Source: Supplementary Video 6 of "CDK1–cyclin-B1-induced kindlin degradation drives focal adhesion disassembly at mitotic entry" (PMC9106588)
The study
The authors examine how kindlins, adaptor proteins that activate integrins at focal adhesions, behave through the cell cycle, and what altering them does to cell shape, adhesion and division.

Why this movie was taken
It follows cells with a mutant kindlin-2 after release from a cell cycle block. The cells are immortalised mouse fibroblasts whose own kindlin-1 and kindlin-2 genes were deleted; they express EGFP-tagged kindlin-2 in which five serines (S181 and four neighbours) are replaced by alanine, so these sites cannot be phosphorylated (label K2-5SA). They sit on fibronectin, were held at the G2/M border with the CDK1 inhibitor RO3306 for about 20 h, and were filmed right after washout. Images are phase contrast, greyscale; no fluorescence is shown. Left: wide field with a white box, scale bar 50 µm. Right: enlargement of the boxed area, scale bar 30 µm. The printed clock runs from 0 to 295 min; images are 5 min apart (60 frames).

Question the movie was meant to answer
What happens to the shape, attachment and fate of these cells, especially in the boxed area, after release from the block?

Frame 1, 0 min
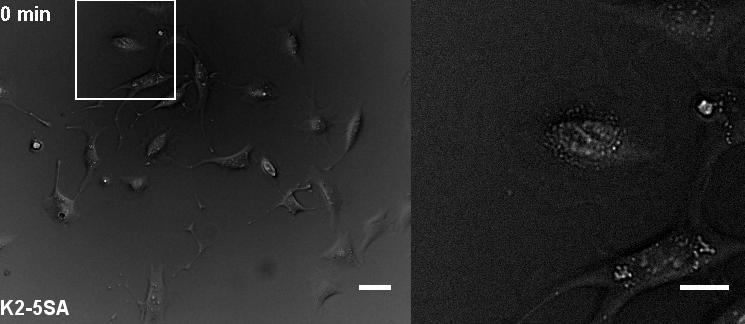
These fibroblasts hold onto fibronectin through integrins, which talin and kindlin switch on by binding the integrin's cytoplasmic tail; the resulting focal adhesions link the matrix to actin and keep the cell spread. In HeLa cells, adhesions already shrink in G2 as cyclin B1 accumulates, and blocking this loss raises the rate of failed mitoses (PMC6122981); once CDK1-cyclin B is active, rounding follows as the actomyosin cortex stiffens. A few integrin contacts and retraction fibres persist, and guide respreading after division. Here the only kindlin is K2-5SA, so the movie asks whether cells lacking these phosphorylation sites can still loosen, round, divide and reattach once RO3306 is removed and CDK1 can work again.

At release, most cells are still attached and interphase-like, as expected with CDK1 only just freed: flat, low in phase contrast, many drawn into spindles or long thin processes. The central boxed cell may be further on. Its oval, granule-rimmed body shows no clear nuclear outline, and a slanting bar about 17 µm long crosses the cleared middle; this could be condensed chromosomes seen edge-on, though one frame cannot exclude a fold. Its thin margin is very faint. The lower cell is stretched between long extensions, its refractile granules, probably lysosomes or lipid droplets, gathered at both ends of the nuclear region. A few small, bright bodies are probably rounded or dying cells, so the block may already have cost some cells.

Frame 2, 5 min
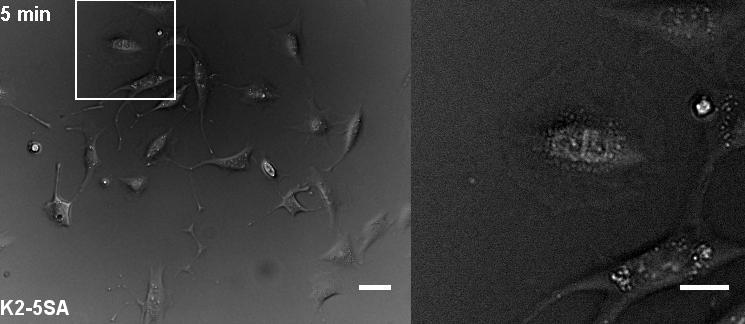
The central cell may already be in mitosis without having rounded up. The slanting bar in its body has turned by about 60° in 5 min and now lies across the long axis, with a fainter streak beside it. A structure that keeps its length, roughly 17–20 µm, while it swings inside a nearly unchanged body fits a chromosome plate carried round by a rotating spindle better than a nuclear fold. The fainter streak could be part of a tilted plate; two chromosome sets starting to separate remain possible, but I see no gap widening between them. Without a DNA label, or more frames, aligned organelles cannot be excluded. Its body stays low and tapered within a faint, broad margin, so it shows none of the retraction expected when adhesions are dismantled.

The lower cell keeps its long extensions. Its granules regroup at both ends of the nuclear region, the branched chain at one end gathering into a clump, which probably reflects motor transport along microtubules. Most other cells remain spread, with no clear wave of rounding.

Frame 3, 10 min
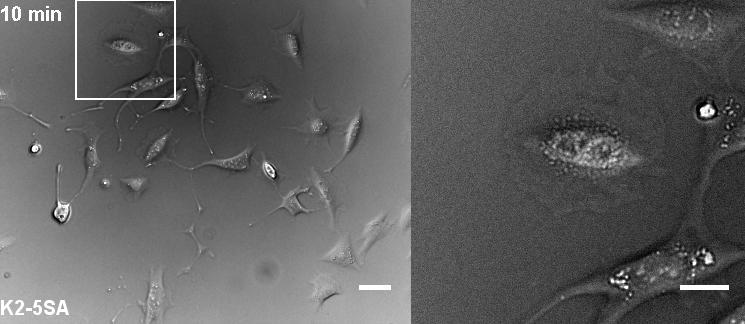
The central cell is probably still turning its spindle, not separating chromosomes. Its bar becomes curved and less distinct, and now lies obliquely the other way, about 50° further round than at 5 min. The two rounded, darker domains along the long axis lie on either side of this bar, so they are more likely the two organelle-poor halves of a spindle than two chromosome sets or two nuclei. A turn of some 50° every 5 min is plausible if a spindle in a flat cell is not held along one axis by its cortical anchors. Anaphase remains possible without a DNA label, but nothing splits and there is no cleavage furrow. The body keeps its tapered outline within a broad, wavy margin roughly 90 µm across, so the edge adhesions show no sign of letting go, perhaps because K2-5SA keeps integrins engaged.

A cell near the edge of the wide field behaves differently: its body contracts into a compact, refractile ball while a long process stays anchored. This could be mitotic rounding or injury. The lower boxed cell stays stretched, and most others remain attached.

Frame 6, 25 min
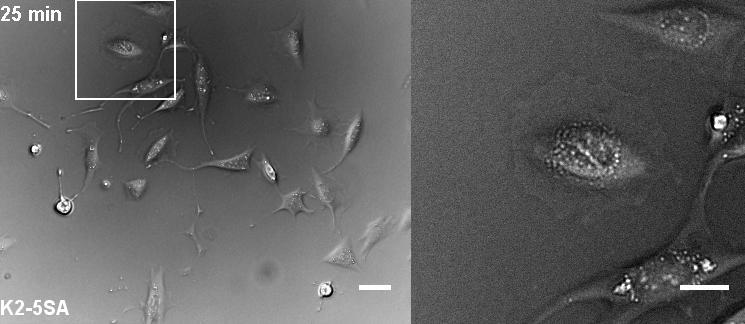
The central cell behaves like a metaphase cell whose spindle is still finding its orientation. The bar runs along the body's long axis at 15 min, swings to an oblique angle by 20 min and then holds there to 25 min, lying about 40° off the long axis and 15–20 µm long, in a clearer oval ringed by granules. Continued turning, then settling, fits chromosomes gathered into a plate edge-on, with the spindle excluding organelles; a nuclear fold is unlikely to rotate this way, though there is no DNA label. Astral microtubules normally steady the spindle against a rounded, stiff cortex, so the wandering may reflect the cell's flatness. The cell still keeps its tapered body inside a continuous, scalloped thin margin, so spindle assembly seems to proceed without adhesion release.

Rounding is not abolished across the population: a spread cell near the lower edge contracted between 15 and 20 min into a refractile ball holding thin fibres, probably mitotic entry, though collapse from injury is possible. The earlier ball also persists, its anchored process now shorter. K2-5SA cells therefore vary, perhaps with expression level or adhesion strength.

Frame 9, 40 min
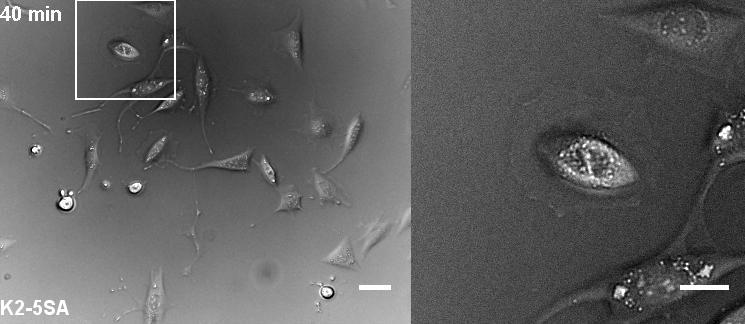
The central cell is starting to round, but only its body, while its spindle turns partly toward the cell's long axis. The putative metaphase plate lay about 40° off the long axis at 25 min; it is steeper by 30 min, indistinct at 35 min, and at 40 min stands about 55° off it. A spindle perpendicular to the plate would therefore still be tilted to the cell's length, perhaps on its way to the alignment that cortical dynein pulling on astral microtubules commonly gives. The body also shortens and thickens into a brighter, sharper-edged lens with a blunter tapered end, probably through cortical tension and pressure. The thin scalloped margin stays well beyond it on most sides, so the cell is lifting its centre without freeing its edge. I see no chromosome separation or furrow.

A small triangular cell elsewhere contracts into a refractile ball between 30 and 40 min, further evidence that K2-5SA does not block rounding. The earlier ball pulls in its anchored process but carries bud-like protrusions, leaving mitotic blebbing or death possible.

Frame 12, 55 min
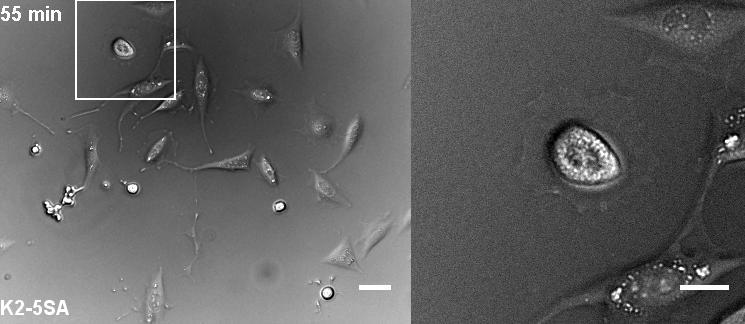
The central cell's body rounds up much further, so K2-5SA delays or slows rounding rather than preventing it. Between 40 and 50 min the lens-shaped body shortens from its tapered ends, and by 55 min it is a compact, thicker, sharply outlined wedge. Cortical actomyosin tension and internal pressure are drawing the cell's bulk together, yet a faint margin remains around it and changes outline from frame to frame. Movement at the edge favours a live, thin sheet still held to fibronectin over a dead footprint, though retraction fibres may contribute. Granules now obscure the putative plate as the body thickens, so I cannot stage the chromosomes; no furrow is visible.

Elsewhere, a polygonal spread cell collapses within 5 min, by 45 min, into a refractile ball whose thin tether is gone by 55 min, suggesting rapid adhesion loss through mitotic rounding, although death cannot yet be excluded. The earlier budding ball separates by 50 min into two clusters of bright lobes, joined only by a narrow bridge and further apart at 55 min. Two bodies moving apart favour a blebbing cytokinesis over apoptosis, so its contraction probably was mitotic rounding. The lower boxed cell stays stretched.

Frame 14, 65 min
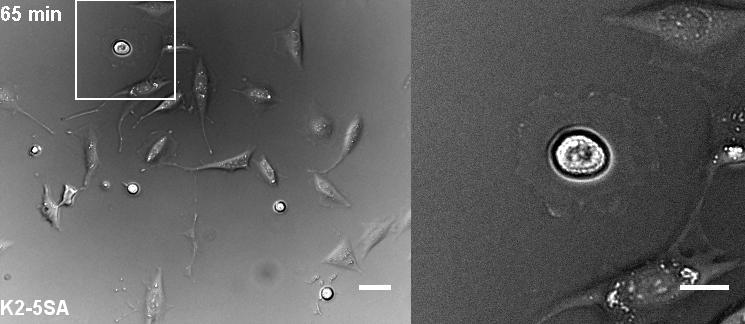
The central cell completes the rounding of its body, though late, but its edge never lets go. The wedge becomes a smaller, smooth oval by 60 min and stays compact at 65 min, with the thick dark rim and halo of a tall cell. Around it, a thin scalloped sheet still spreads about 75 µm across, and its bright flecks shift position between frames, as small ruffles would. These flecks therefore probably mark the active edge of a continuous lamella anchored by K2-5SA-bound integrins, with the round body sitting on top, although retraction fibres may lie within it. A cell that dismantles its adhesions would instead retract this margin. Dark patches inside the body may be chromosomes or spindle, but I cannot stage them, and there is no furrow.

The lobed pair elsewhere supports division: between 55 and 65 min its two bodies lose their bright lobes and flatten into angular, adherent shapes still joined by a thin bridge. These are probably daughters reattaching with ordinary speed. The other refractile balls remain round, and the lower boxed cell stays spread.

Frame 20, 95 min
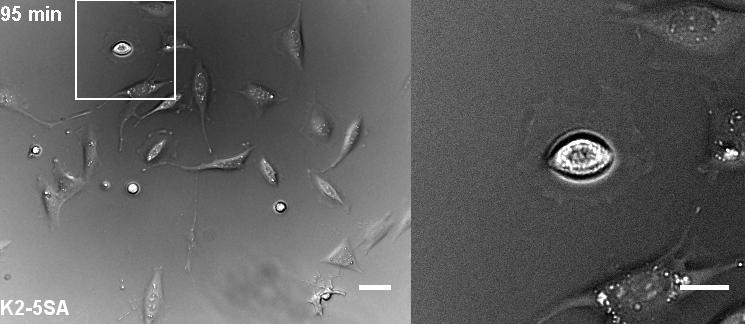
The central cell cannot hold its body round. The smooth oval grows a point at one end by 75 min and at both by 85–95 min, ending as a longer, narrower lens. The thin sheet still surrounds it, its ruffled edge well out from the body on all sides. Because the edge is still spread, the simplest reading is that attached cytoplasm pulls on the ends as cortical tension eases or the sheet's pull grows; K2-5SA-bound integrins probably supply that anchorage. Anaphase elongation is less likely, since no furrow follows. A mitotic delay or slippage is possible, but I cannot stage the chromosomes.

The lower-edge ball, rounded since about 20 min, does divide: it splits into bright lobes between 75 and 80 min, which flatten into branched, attached shapes by 95 min, partly along the fibres it had kept while round. Its roughly hour-long round phase makes this probably mitosis. The earlier lobed pair also spreads further, supporting division there. K2-5SA thus permits division and reattachment in some cells, while other balls stay round.

The lower boxed cell's branch withdraws to a free, knobbed tip, probably ordinary interphase detachment.

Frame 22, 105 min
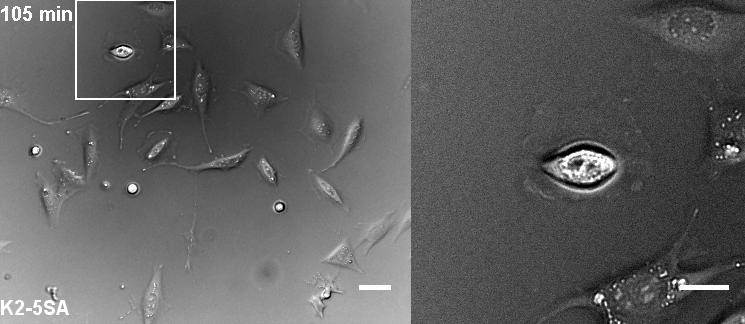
The central cell keeps losing its rounded shape without dividing. Its lens lengthens by about 6 µm between 95 and 105 min, mostly in the last 5 min, with both ends drawn to finer points. This continued stretching along one axis strengthens the idea that the spread sheet around the body, held by K2-5SA-bound integrins, outpulls a relaxing cortex. Anaphase elongation remains possible: the single dark central area becomes irregular patches with brighter material between them. Without a DNA label, these could be chromosomes, a reforming nucleus or displaced organelles, and I see no furrow. Small, faint patches beside the body lie at or within the sheet's edge and come and go between frames, so they are probably ruffles or small protrusions, showing that actin assembly continues at the periphery.

The lower-edge division products remain branched and attached, supporting reattachment after division there. Three refractile balls stay round, so their fate is unresolved, and the lower boxed cell remains spread, with its knobbed branch little changed.

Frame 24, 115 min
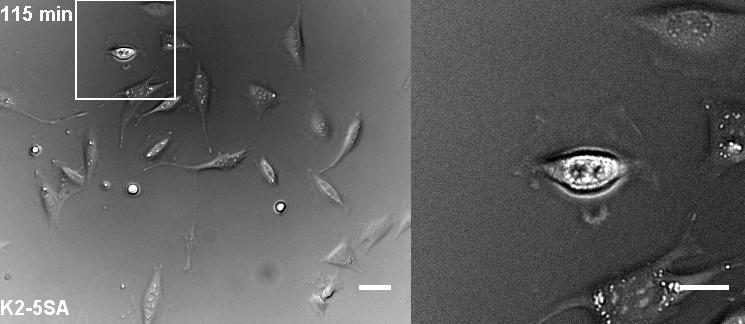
The central cell's body flattens back toward a sheet that it never retracted, still without dividing. By 110 min a fine process leaves one pointed end, and by 115 min faint membrane fans from both ends, while the lens grows longer. A curled rim about 15 µm wide also appears beside the body, absent 5 min earlier. This looks like a ruffle folding back from the thin sheet, as Rac-driven actin polymerisation would make, though a large bleb is possible. The cell is thus protruding at its edge while its centre remains tall, which is partial flattening on existing attachments rather than respreading from a detached state; K2-5SA-bound integrins probably provide those attachments.

Inside, one central dark area at 110 min becomes two, roughly 10 µm apart along the long axis. They could be separated chromosome sets or a lobed or double nucleus, so late anaphase remains possible alongside slippage. No furrow has formed between them.

The lower-edge division products flatten further, with fewer spikes, supporting reattachment after division. Three balls remain round.

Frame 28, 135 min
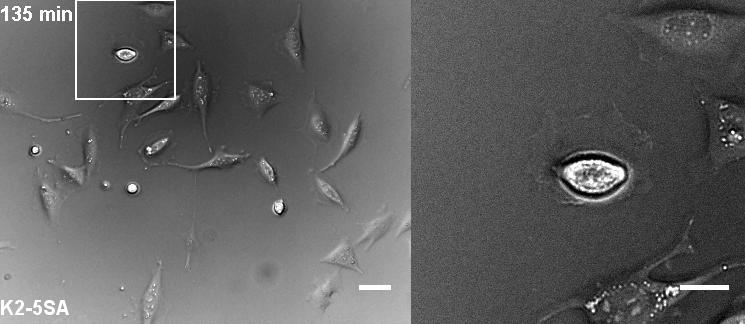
The central cell's flattening reverses, and its body contracts again without dividing. At 120 min, curled ruffles lie toward one end of the body, but they shrink to faint flecks by 125–130 min. Between 130 and 135 min its pointed ends pull in, leaving a shorter, thicker lens with one end now blunt and dark-rimmed. Cortical tension has probably regained the upper hand over the pull from the ends. The periphery does not follow: a thin sheet still reaches well beyond one long side of the body, with a scalloped, flecked edge. Body contraction and edge attachment are therefore being controlled separately here.

The two internal dark areas blur at 120 min, reappear at 125 min and are lost again by 135 min. That weakens late anaphase, since separated chromosome sets should stay apart. Prolonged mitosis with unstable shape now seems at least as likely as slippage.

One refractile ball becomes uneven and lobed at 130–135 min, perhaps dividing or blebbing; two others stay round. The lower-edge division products flatten further, and the lower boxed cell briefly widens a web at its branch before thinning it again.

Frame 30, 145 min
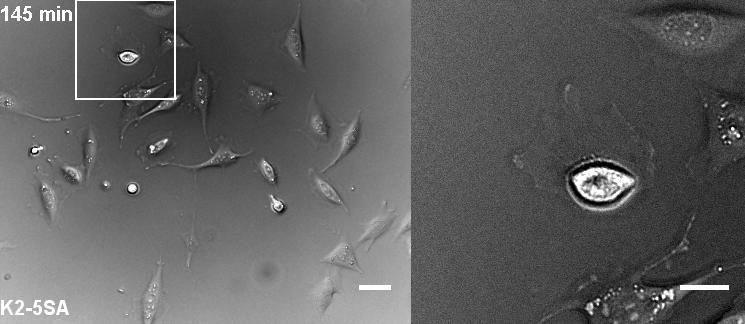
The central cell still has not divided, and its tall body is moving off-centre on the sheet it stands on. The body shifts about 8 µm between 135 and 145 min and becomes a teardrop, probably through uneven tension on its attachments. On the side it leaves, the sheet's scalloped edge stays out and sends up a new lobe at 145 min, so that the edge now lies about 50 µm from the body. That distance grows both because the body has moved away and because the edge protrudes, probably by actin assembly anchored through K2-5SA-bound integrins. On the opposite side, a ruffled fringe borders the body at 140 min and is gone by 145 min. Two dark internal areas show at 140 min but merge into one irregular patch by 145 min, with no furrow, so I still cannot separate prolonged mitosis from slippage.

The ball that became lobed at 135 min puts out a branched process at 140 min, which thickens into a blunt lobe by 145 min. A second ball buds bright lobes by 145 min. Both could be blebbing, dividing or dying. The third stays round.

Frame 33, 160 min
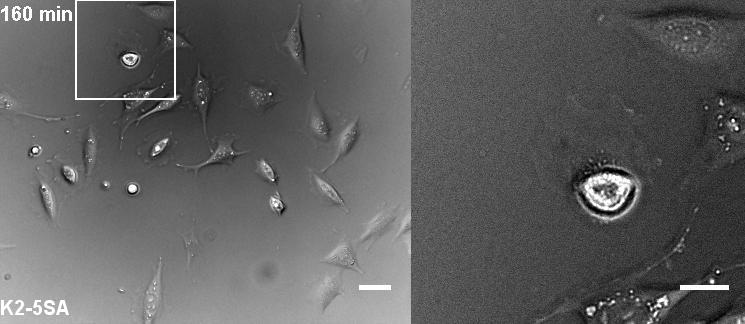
The central cell rounds its body again, now near one border of its sheet. Its teardrop shortens from about 38 to 31 µm by 155 min as the pointed end pulls in, suggesting cortical tension is again winning in the body. The far scalloped edge becomes faint and broken but can still be followed, so the sheet there has probably thinned or stopped ruffling rather than detached. On the opposite side, a thin tongue about 15 µm long grows from 150 min, then largely vanishes by 160 min: actin protrudes there without lasting adhesion. By 160 min the body is a lopsided dome, flattened on the side facing the large sheet and edged there by a patch of dark-and-bright specks that has grown since 145 min, perhaps small blebs, granules or retraction fibres linking body and sheet. The dark central area stays single and irregular, with no furrow, favouring prolonged mitosis slightly over slippage.

The ball that budded by 145 min is round again at 150 min, so that was blebbing rather than division. The branched ball stays irregular, and the third stays round.

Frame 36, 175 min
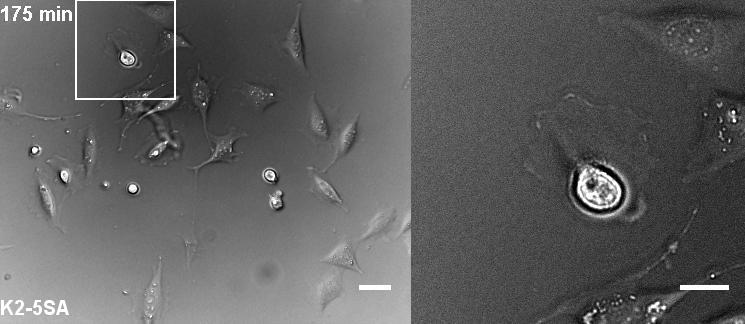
The central cell keeps its body rounded while its sheet stays spread and active, so cortical contraction and edge protrusion are running at once. Its lopsided dome becomes nearly circular by 165–170 min, and the scalloped edge 40–50 µm away ruffles strongly again. This shows that the large, thin sheet on that side had stayed in place, probably held by K2-5SA-bound integrins and visible mainly where its edge folds. By 175 min the body points toward the sheet along a faint strand, suggesting tension on those attachments, while a new curled ruffle or bleb forms on the opposite side. A compact dark spot now sits off-centre near the pointed end; it could be condensed chromatin or a vacuole. No furrow appears, so the cell's mitotic stage remains unresolved.

Elsewhere, a bright spindle-shaped cell contracts into a refractile ball between 170 and 175 min, perhaps entering mitosis. Its refractile neighbour becomes lobed, so blebbing, division and death all remain possible there.

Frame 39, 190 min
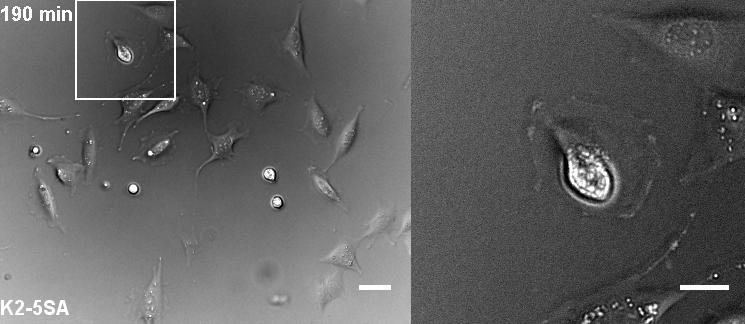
The central cell's body is drawn back toward the middle of its sheet, still without dividing. The faint strand at its pointed end thickens steadily from 180 min into a tapered process roughly 35 µm long, with a ruffled tip by 190 min, and the body shifts about 13 µm that way between 175 and 190 min. Actin protrusion and K2-5SA-bound integrins probably anchor this side while myosin tension draws the body along. By 190 min a thin ruffled rim also borders the opposite side, where the curled ruffle had faded, so the sheet now probably surrounds the body again. Granules crowd the shoulder near the process as it loses its sharp dark edge, suggesting that cytoplasm is flattening there. The compact dark spot blurs into patches, so chromatin remains unstageable. With no furrow, renewed flattening tilts me slightly back toward mitotic slippage, though earlier flattening reversed.

Elsewhere, the lobed refractile cell is round again by 185 min, making blebbing likelier than division. One of the two products of the first division, which had drawn up into a compact bright body, flattens again into an angular, attached shape.

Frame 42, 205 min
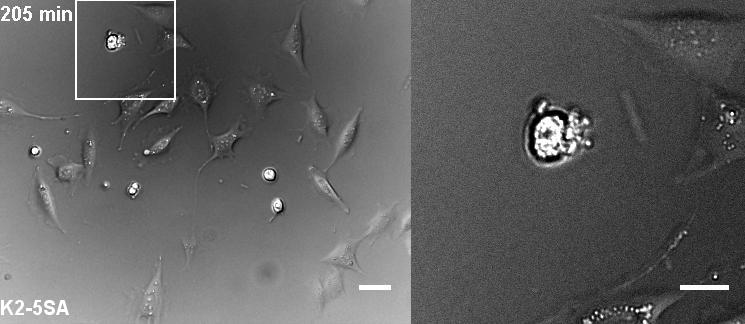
The central cell abruptly loses the sheet it had kept spread throughout and blebs violently, probably the start of apoptosis-like death. Up to 200 min there is no gradual release: the body glides further toward the middle of the sheet, shortening the process in front of it, and a ruffled edge rings it, about 75 by 90 µm. Between 200 and 205 min the sheet vanishes, and the body jumps about 30 µm toward the former process side as a compact, very refractile mass with bright, knobbly buds crowded on the opposite flank. The integrin contacts at the edge probably gave way together, letting cortical tension snap the cell inward, while strong actomyosin contraction drives membrane off the weakened cortex. Death after prolonged mitosis or slippage fits, but daughters elsewhere in this field also bleb during division, so a blebbing division or a recoverable collapse remains possible. I see no clear furrow.

Elsewhere, a ball that had stayed round since about 40 min splits into two main lobes by 205 min, perhaps dividing. Another extends a short tail, suggesting attempted reattachment, while most interphase cells stay spread.

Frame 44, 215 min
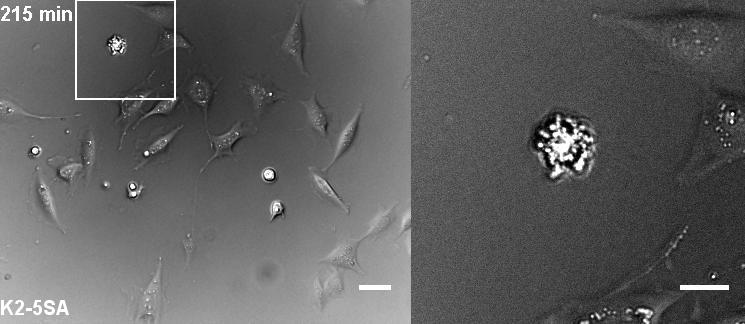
The central cell is now blebbing over its whole surface, which strengthens the case that it is dying. At 205 min the buds crowded one flank beside a smooth, dark-rimmed cortex. By 210 min they cover nearly the entire body and a knobbly projection sticks out, and by 215 min that projection has pulled in or been replaced by a rosette of bright beads. Strong actomyosin contraction, in apoptosis driven by caspase-cleaved ROCK1 (PMC8087448), is probably tearing membrane from the cortex all round. The cell stays in place, so some attachment probably remains, but it re-forms no sheet or process. Two separating bodies or a furrow would support division, and I see neither. Death after prolonged mitosis or slippage is therefore the leading reading, though blebs can still be reabsorbed.

Elsewhere, the two-lobed ball looks increasingly like a dividing cell: at 210 min one half is a smooth ball while the other blebs, and by 215 min the second half sits beside it as its own body with a short side process. The tailed ball's tail shortens to a stub, weakening my suggestion of reattachment. Neighbouring interphase cells stay spread.

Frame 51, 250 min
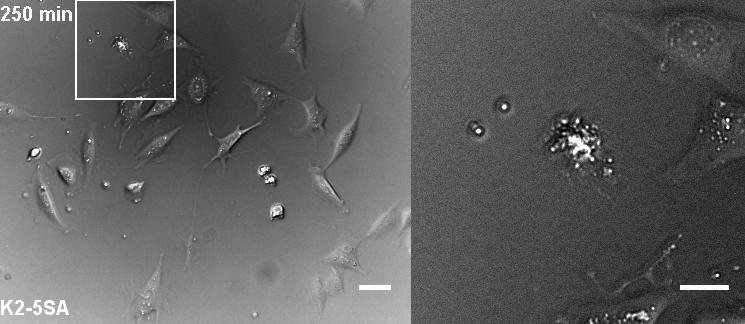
The central cell is now breaking up, which makes death, not division, its almost certain fate. Until 225 min its blebs still form a compact rosette, so contraction keeps the body together. From 230 min the rosette loosens, by 240 min specks trail off one flank, and by 250 min the thick dark rim of a tall cell has gone, leaving a small, ragged cluster of granules. Apoptotic fragmentation, perhaps with late membrane rupture, would explain this, though no death marker is shown. The residue stays in place, so some remains are probably still stuck to fibronectin. Two round bodies nearby change position between frames; they could be shed apoptotic bodies or drifting debris.

Other K2-5SA cells fare better. One ball, rounded since 175 min, splits into two similar lobes at 245 min that stay paired at 250 min, probably late division. The pair that formed at 205–215 min respreads unevenly: one half flattens by 220–225 min with the other still a ball on its edge, and by 240 min only a single angular, attached body can be made out, so cytokinesis may have failed, or two daughters overlap. The tailed ball pushes out short processes without flattening and is more compact by 250 min, while the lower boxed cell grows new webbed branches.

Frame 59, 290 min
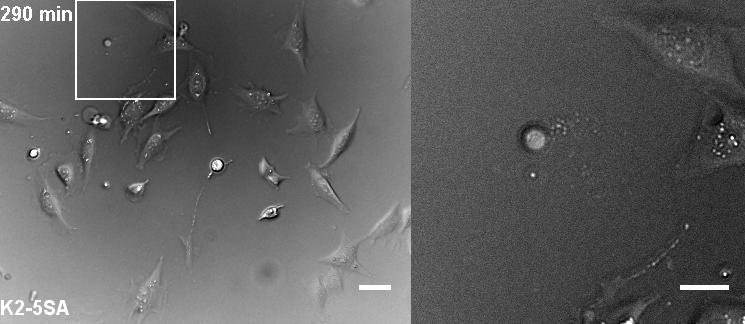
The dead central cell finally lets go of the matrix, ending its long, unstable rounding without a visible division. Its granular remains hold in place through 265 min, condense into a smaller clump by 270 min and are gone at 275 min, so the last attachments probably failed within 5 min. Faint specks left behind are probably torn-off membrane or adhesion remnants on fibronectin. The round body beside them at 290 min was absent at 285 min, so it is more likely drifting debris than part of this cell.

Other K2-5SA cells still round and reattach. A spread, branched cell pulls its body into a refractile ball within 5 min, between 250 and 255 min, and stays tethered by long processes that thin afterwards, probably at mitotic entry. The paired lobes flatten into two adjoining attached bodies, strengthening the case for division. The long-round ball beside them becomes an attached spindle from 270 min without visibly splitting, so slippage is possible there. Death is therefore one outcome among several.

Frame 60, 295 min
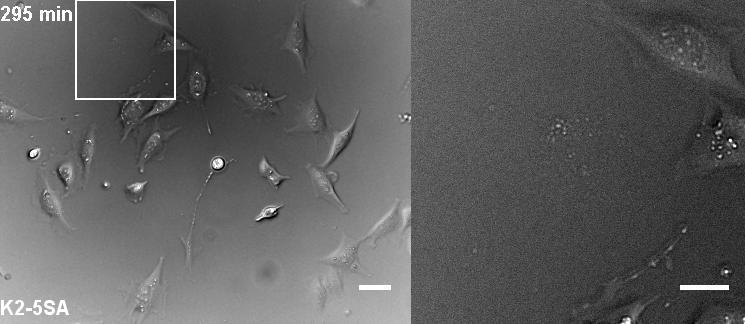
The boxed cell leaves only an adherent footprint, so the movie ends with its death and detachment rather than division. The round body beside its remnants at 290 min is gone at 295 min, while the small cluster of specks holds its place. That supports drifting debris for the body, and membrane or adhesion fragments, perhaps still integrin-bound, for the specks. No cell has regrown over the site.

Elsewhere, the cell that had rounded by 255 min stays refractile and tethered, its long beaded process now more distinct. Cortical tension has rounded its body without freeing its periphery, which fits mitosis with persistent adhesion, but its fate lies beyond the movie. The attached spindle that came from a long-round ball draws out slightly further at its ends, suggesting continued respreading.

K2-5SA cells can therefore round, probably divide and reattach. The boxed cell rounded only its body, late and unstably, on a sheet that stayed spread for some 200 min, and then died undivided. Without a control or DNA label here, I cannot assign that to lost phosphorylation rather than to the long CDK1 block.

